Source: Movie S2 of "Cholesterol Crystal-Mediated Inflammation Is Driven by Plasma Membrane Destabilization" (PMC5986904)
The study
The authors ask how small cholesterol crystals, which are found in early atherosclerosis, act on mouse macrophages and their plasma membrane. They use cell-death assays, atomic force microscopy (AFM) and cholesterol-transfer assays.

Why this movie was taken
To look at crystal contact without a living cell. Giant plasma-membrane vesicles (GPMVs) were made by PFA treatment of biotin-labelled, bone-marrow-derived macrophages from GFP-transgenic mice, and anchored to streptavidin-coated glass. A cholesterol crystal glued to an AFM cantilever was held on one vesicle at constant height. Grey levels show GFP fluorescence (488 nm laser, FITC channel); GFP is inside the vesicles. Single panel, one image every 30 s; the movie is a time segment of a longer recording. The first frame has no clock and a lighter background, presumably extra illumination to show the cantilever position (not stated). The printed clock ends at 17 min 30 s, presumably counted from crystal contact. Scale bar 10 µm. Other movies use an empty tip, latex bead or silica.

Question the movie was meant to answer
Does the GFP signal of the contacted vesicle change over time, and how does it compare with vesicles not contacted?

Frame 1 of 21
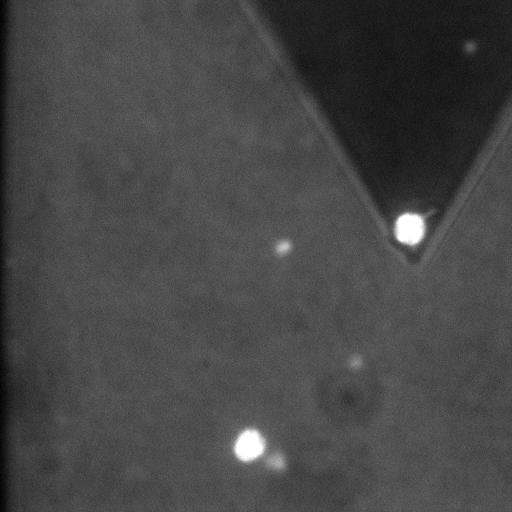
Each bright body is a giant plasma-membrane vesicle, a blister of macrophage membrane that was pinched off after PFA treatment and filled with cytosol containing GFP. Such vesicles are known to keep much of the membrane's lipid and protein but to lack a nucleus and an organised actin cortex, and they should have little capacity for active repair. GFP, a folded protein of about 27 kDa, cannot cross an intact bilayer, so the GFP signal reports whether the membrane is sealed. The experiment asks whether a cholesterol crystal touching the membrane is enough to make it leak, without signalling, uptake or a death programme in a living cell.

Two large vesicles now hold plenty of GFP, which argues that both membranes are still closed. One lies beneath the apex of the triangular cantilever, where the crystal is mounted; the other sits well away from it and serves as an uncontacted control that shares the same illumination and bleaching. Smaller, dimmer vesicles probably contain less GFP. A thin process at the target vesicle may be a membrane tether or light from the crystal's edge; this frame cannot tell. Both large vesicles look saturated, so a modest early loss of GFP could go unseen.

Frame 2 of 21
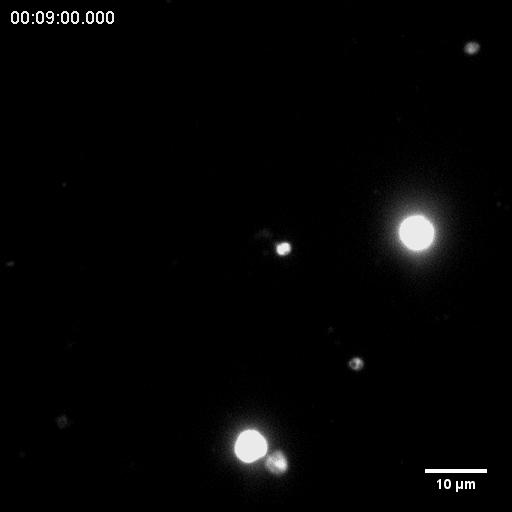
The contacted vesicle is still full of GFP at 9 min on the clock, presumably nine minutes into crystal contact, so its membrane has not opened widely. An unsealed hole of even tens of nanometres should empty a vesicle of about 6 µm within seconds to minutes. A slow, small leak is not excluded, because both large vesicles remain saturated. The glow around the target is no sign of escaping GFP: the uncontacted vesicle has a weaker one, as expected of out-of-focus light.

The target now looks rounder and wider and lies about 1 µm from its earlier place, while the control has hardly moved. The crystal may have pushed it sideways and flattened it against the glass, but the changed illumination also makes the control look slightly larger, so swelling cannot be claimed. The thin process is no longer visible, which leaves its identity open. One small vesicle encloses a round dark patch within an otherwise bright lumen, probably an inner vesicle or organelle remnant that excludes GFP.

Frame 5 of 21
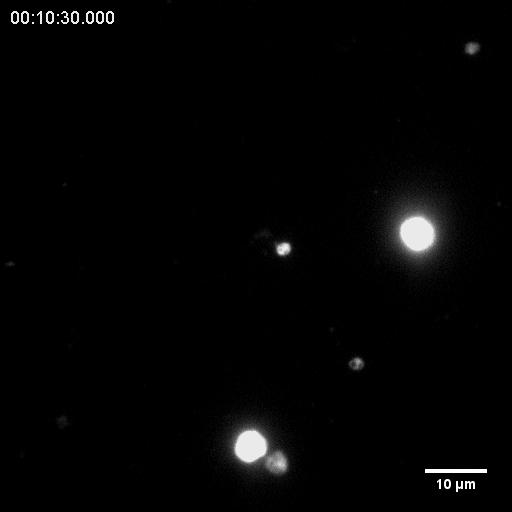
The contacted vesicle still holds most of its GFP at 10 min 30 s, so its membrane has not opened widely over these 90 s. Its lumen remains saturated, and its surrounding glow is only slightly weaker. The small, unsaturated vesicles away from the crystal dim by roughly 10–20%, and the large control's bright disc shrinks slightly. Most of this shared loss comes by 10 min and does not continue to 10 min 30 s, so a change in focus or illumination explains it at least as well as bleaching. A slow leak through small, short-lived defects could be hidden beneath it. A very faint body about 65 µm from the target fades more, by about a third, though a cut-off near black exaggerates losses in anything so dim.

The contacted vesicle has also become slightly less round and has shifted by about 0.15 µm, so its bright outline recedes on one side and stays almost in place on the other. The crystal may be pressing on it unevenly, or the anchored membrane may be settling, but the change is too small to show a loss of volume. If cholesterol is already passing between crystal and bilayer, GFP would not report it until the membrane became leaky.

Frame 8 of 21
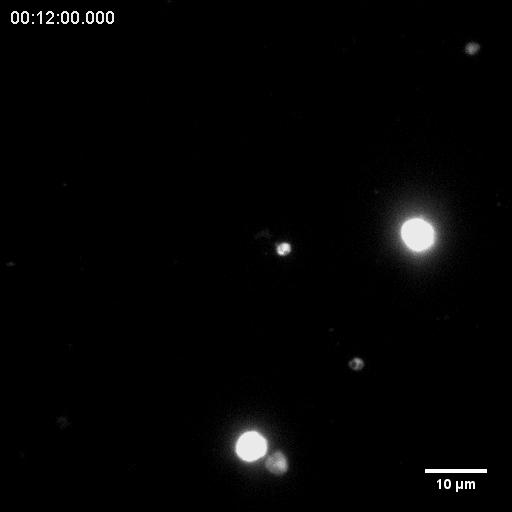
The contacted vesicle keeps most of its GFP through 12 min, so its membrane still shows no wide, lasting hole. Its bright disc loses only about 3% of its area, while the disc of the large uncontacted control loses about 5% and the glow weakens around both. A cause shared by all vesicles, such as focus or illumination, is therefore enough to explain the slight dimming, and nothing in it points to leakage.

The contacted vesicle does change in one way more than the control: it becomes a little more oblong and moves by about 0.15–0.2 µm. Its outline recedes by about 0.2 µm on one side and advances by about 0.1 µm on the other, which is a shift with a small change of shape, not a loss of volume. The control shifts slightly too, so part of this is probably common drift. The rest fits the crystal pressing on the vesicle or the membrane settling around its anchors. A uniform loss of GFP should instead pull the saturated outline in from all sides.

The very faint body far from the crystal loses about another quarter of its signal, while the other small vesicles dim only a few per cent. Nothing here yet shows that crystal contact has permeabilised the bilayer; any cholesterol transfer or local membrane stress would be invisible to GFP.

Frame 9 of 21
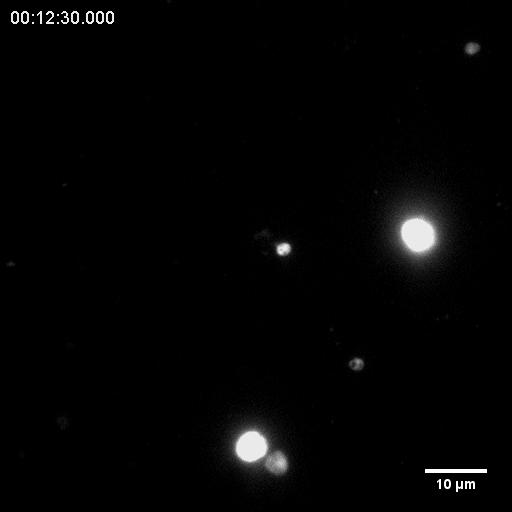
The contacted vesicle did not visibly lose GFP in these 30 s, so its membrane still has no wide, lasting opening at 12 min 30 s. Its bright disc keeps the same area and the same slightly oblong shape, and its small shift relative to the glass has nearly stopped. This fits a vesicle resting in a stable shape between crystal and glass better than one steadily emptying, although saturation could still hide a small leak.

The glow is a little stronger around both the contacted vesicle and the large uncontacted control. Escaping GFP from one vesicle would not brighten both, so a shared cause such as illumination or focus is more likely. The clear small vesicles, including the one with the round dark patch, are essentially unchanged. Only the very faint body far from the crystal dims a little further.

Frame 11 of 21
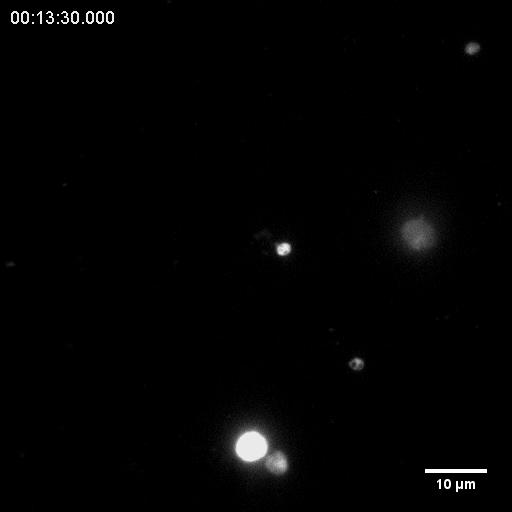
The contacted vesicle's membrane has opened: between 12 min 30 s and 13 min 30 s it lost most of its GFP, falling from saturation to roughly a third of full brightness at most. The picture stamped 13 min exactly repeats the one before, so the opening cannot be timed more closely within that minute. The large control remains saturated and the clear small vesicles are unchanged, so bleaching or dimmer illumination cannot explain the loss. A faint body of nearly the same size stays in place, which argues against detachment, loss of focus or full collapse. Released GFP should diffuse away within seconds, so no escaping cloud is expected at this sampling.

One uncontacted body does change in the same minute: the very faint one about 65 µm away, which had been fading since 9 min, disappears. It could be a small vesicle that leaked or came loose, or a faint reflection of the target, so the crystal may not be the only thing that can end such a signal.

Emptying the contacted vesicle this fast needs an opening of at least tens of nanometres, or many smaller pores. After minutes without obvious loss, this suggests a threshold failure, perhaps as cholesterol transfer or crystal pressure destabilised the bilayer; these frames cannot separate the two. The remaining uneven signal may be GFP still leaving or protein crosslinked by PFA.

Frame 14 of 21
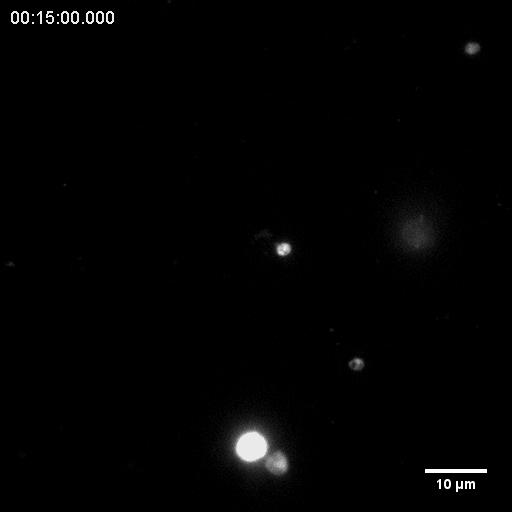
The opened vesicle keeps losing GFP, so its membrane did not reseal promptly after it failed. Its signal falls clearly by 14 min but only a little more by 15 min, while the large control stays saturated and the small vesicles hardly change. Loss spread over tens of seconds fits one pore tens of nanometres wide, or several smaller ones, better than a broad tear, which should empty the lumen within seconds.

The slowing is expected as the GFP gradient runs down, but the faint remainder suggests a fraction that cannot leave easily: probably GFP crosslinked by PFA, or membrane autofluorescence. Late pore closure that traps some GFP would look similar. This remnant keeps about the same width and place, so the vesicle has leaked without obvious collapse.

A short, thin streak at its edge now shows against the dim lumen. It could be a membrane tether or the crystal's edge, and does not mark the leak site.

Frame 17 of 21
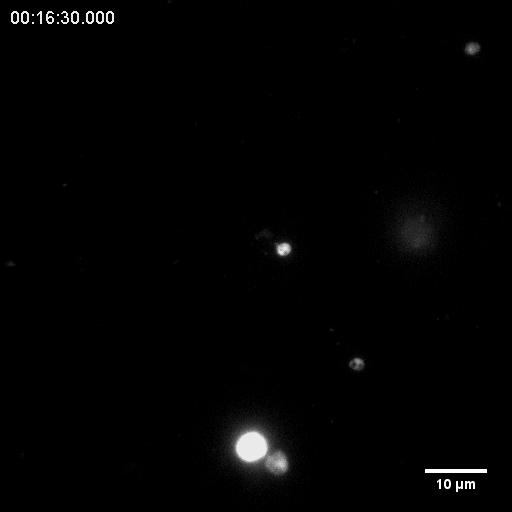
The opened vesicle has nearly finished emptying. Its remaining signal fades only slightly more between 15 min and 16 min 30 s, far less than during the main loss. The small unsaturated vesicles, which would reveal bleaching better than the saturated large control, show no comparable fading. The last decline therefore probably reflects GFP still trickling out through a membrane that remains leaky, which weakens the idea that a pore closed late and trapped free GFP. The change is small, however, so slow release of loosely held protein is also possible.

A faint, blurred remnant stays in place at about its former width, so the vesicle has lost its contents without visibly bursting or detaching. This residue is probably PFA-crosslinked GFP or autofluorescence. The short streak at its edge also persists as the lumen dims, so it is unlikely to be freely soluble GFP; a membrane fold or tether, or the crystal's edge, remains possible.

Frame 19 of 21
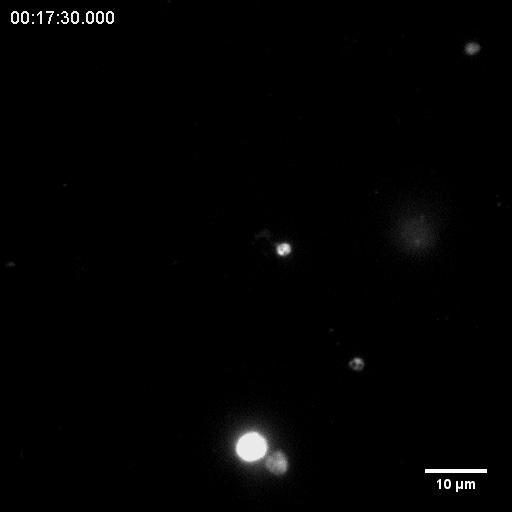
The opened vesicle is close to a plateau: its faint remnant loses only about 7% between 16 min 30 s and 17 min 30 s and keeps its place and approximate width. The other vesicles dim too, by about 1–10%, so part of this last loss is shared and need not be leakage. Most freely soluble GFP has therefore probably gone, leaving PFA-crosslinked GFP, autofluorescence or both. With so little left to escape, GFP can hardly tell whether the pore is still open or has closed. A small spot within the remnant keeps its brightness while its surroundings fade, so it is perhaps held or clumped protein, but this is close to the noise.

The large uncontacted vesicle remains saturated and the clear small ones still hold their signal; among uncontacted bodies only the very faint one has gone. The major loss is thus in the vesicle under the crystal, which supports contact-induced leakage without a living cell's death programme. Still, this is one vesicle, and saturation could hide a partial loss from the control. Spontaneous failure and pressure from the crystal remain possible in this movie alone, and repeats and the other tips are needed to separate these from a cholesterol-specific effect.

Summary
Giant plasma-membrane vesicles are sealed pieces of macrophage membrane filled with GFP, which is too large to cross an intact bilayer. Losing it reports a leak, here without a living cell's signalling or death programme. From 9 min to 12 min 30 s, the vesicle under the crystal stayed saturated with GFP, so its membrane had no wide, lasting hole, although a small leak could be hidden. It became slightly oblong and shifted by a few tenths of a micrometre, perhaps under the crystal's pressure, while its slight dimming was shared with uncontacted vesicles. Between 12 min 30 s and 13 min 30 s the membrane failed and most of the GFP left. Loss continued more slowly to 15 min, then approached a plateau by 17 min 30 s. Loss spread over tens of seconds fits restricted pores better than a broad tear. The large uncontacted vesicle stayed saturated and the clear small ones largely kept their signal, but one very faint uncontacted body faded and disappeared in the same minute as the failure. Cholesterol transfer, crystal pressure or both could have weakened the bilayer; GFP cannot tell which.

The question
Yes: the contacted vesicle loses nearly all its GFP signal, while every clearly visible uncontacted vesicle keeps its own. Frames 2–9 show it full, frame 11 shows the major drop, and frames 14–19 show the low remainder; the pictures stamped 13 min, 14 min 30 s, 17 min, 18 min and 18 min 30 s only repeat the ones before and add nothing. The small, unsaturated vesicles are the best evidence against bleaching or lamp changes, because saturation could hide a partial loss in the large control. The exception, a very faint body about 65 µm away, means the loss was not strictly confined to the contacted vesicle. In the companion movies, vesicles held under an empty tip, a latex bead or silica kept most of their GFP for about two hours, with no drop like this one (a late dimming under the bead was shared by its neighbours). That makes mere contact or simple pressure a weaker explanation. The cause is still only partly answered: each condition shows one contacted vesicle, contact forces may differ, the first minutes here are missing, and spontaneous failure is possible. In other work, vesicles of this kind made from endothelial cells let in 10 kDa dextran (PMC5751824), so their membranes are not always tight.

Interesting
1. The membrane holds for minutes, then fails within one minute. This may mean damage accumulates to a threshold. I am confident of the sudden major loss, but not of the threshold, since saturation could mask earlier leakage. Repeats with lower exposure, faster imaging and recorded cantilever force would test it.

2. A very faint uncontacted body fades from 9 min and disappears between 12 min 30 s and 13 min 30 s, while even dimmer specks persist. It could be a small vesicle that leaked or came loose, or a reflection of the bright target. I am sure it disappears, unsure what it is. Many uncontacted vesicles followed with a membrane dye would give the spontaneous loss rate.

3. The contacted vesicle becomes slightly oblong before failing. Local pressure or anchoring may raise membrane tension. Confidence is low, because the change is only a few pixels and part of the shift is drift. A membrane dye, three-dimensional imaging and varied force would help.

4. A faint, blurred remnant persists, with a streak and a spot. It could be PFA-crosslinked GFP or membrane autofluorescence, but light from the crystal or its glue is also possible, so it does not prove that the vesicle kept its shape. Membrane dye, GFP-free vesicles and a crystal imaged alone would distinguish these; bleaching the remnant and watching for recovery would test whether its fluorescence is mobile.

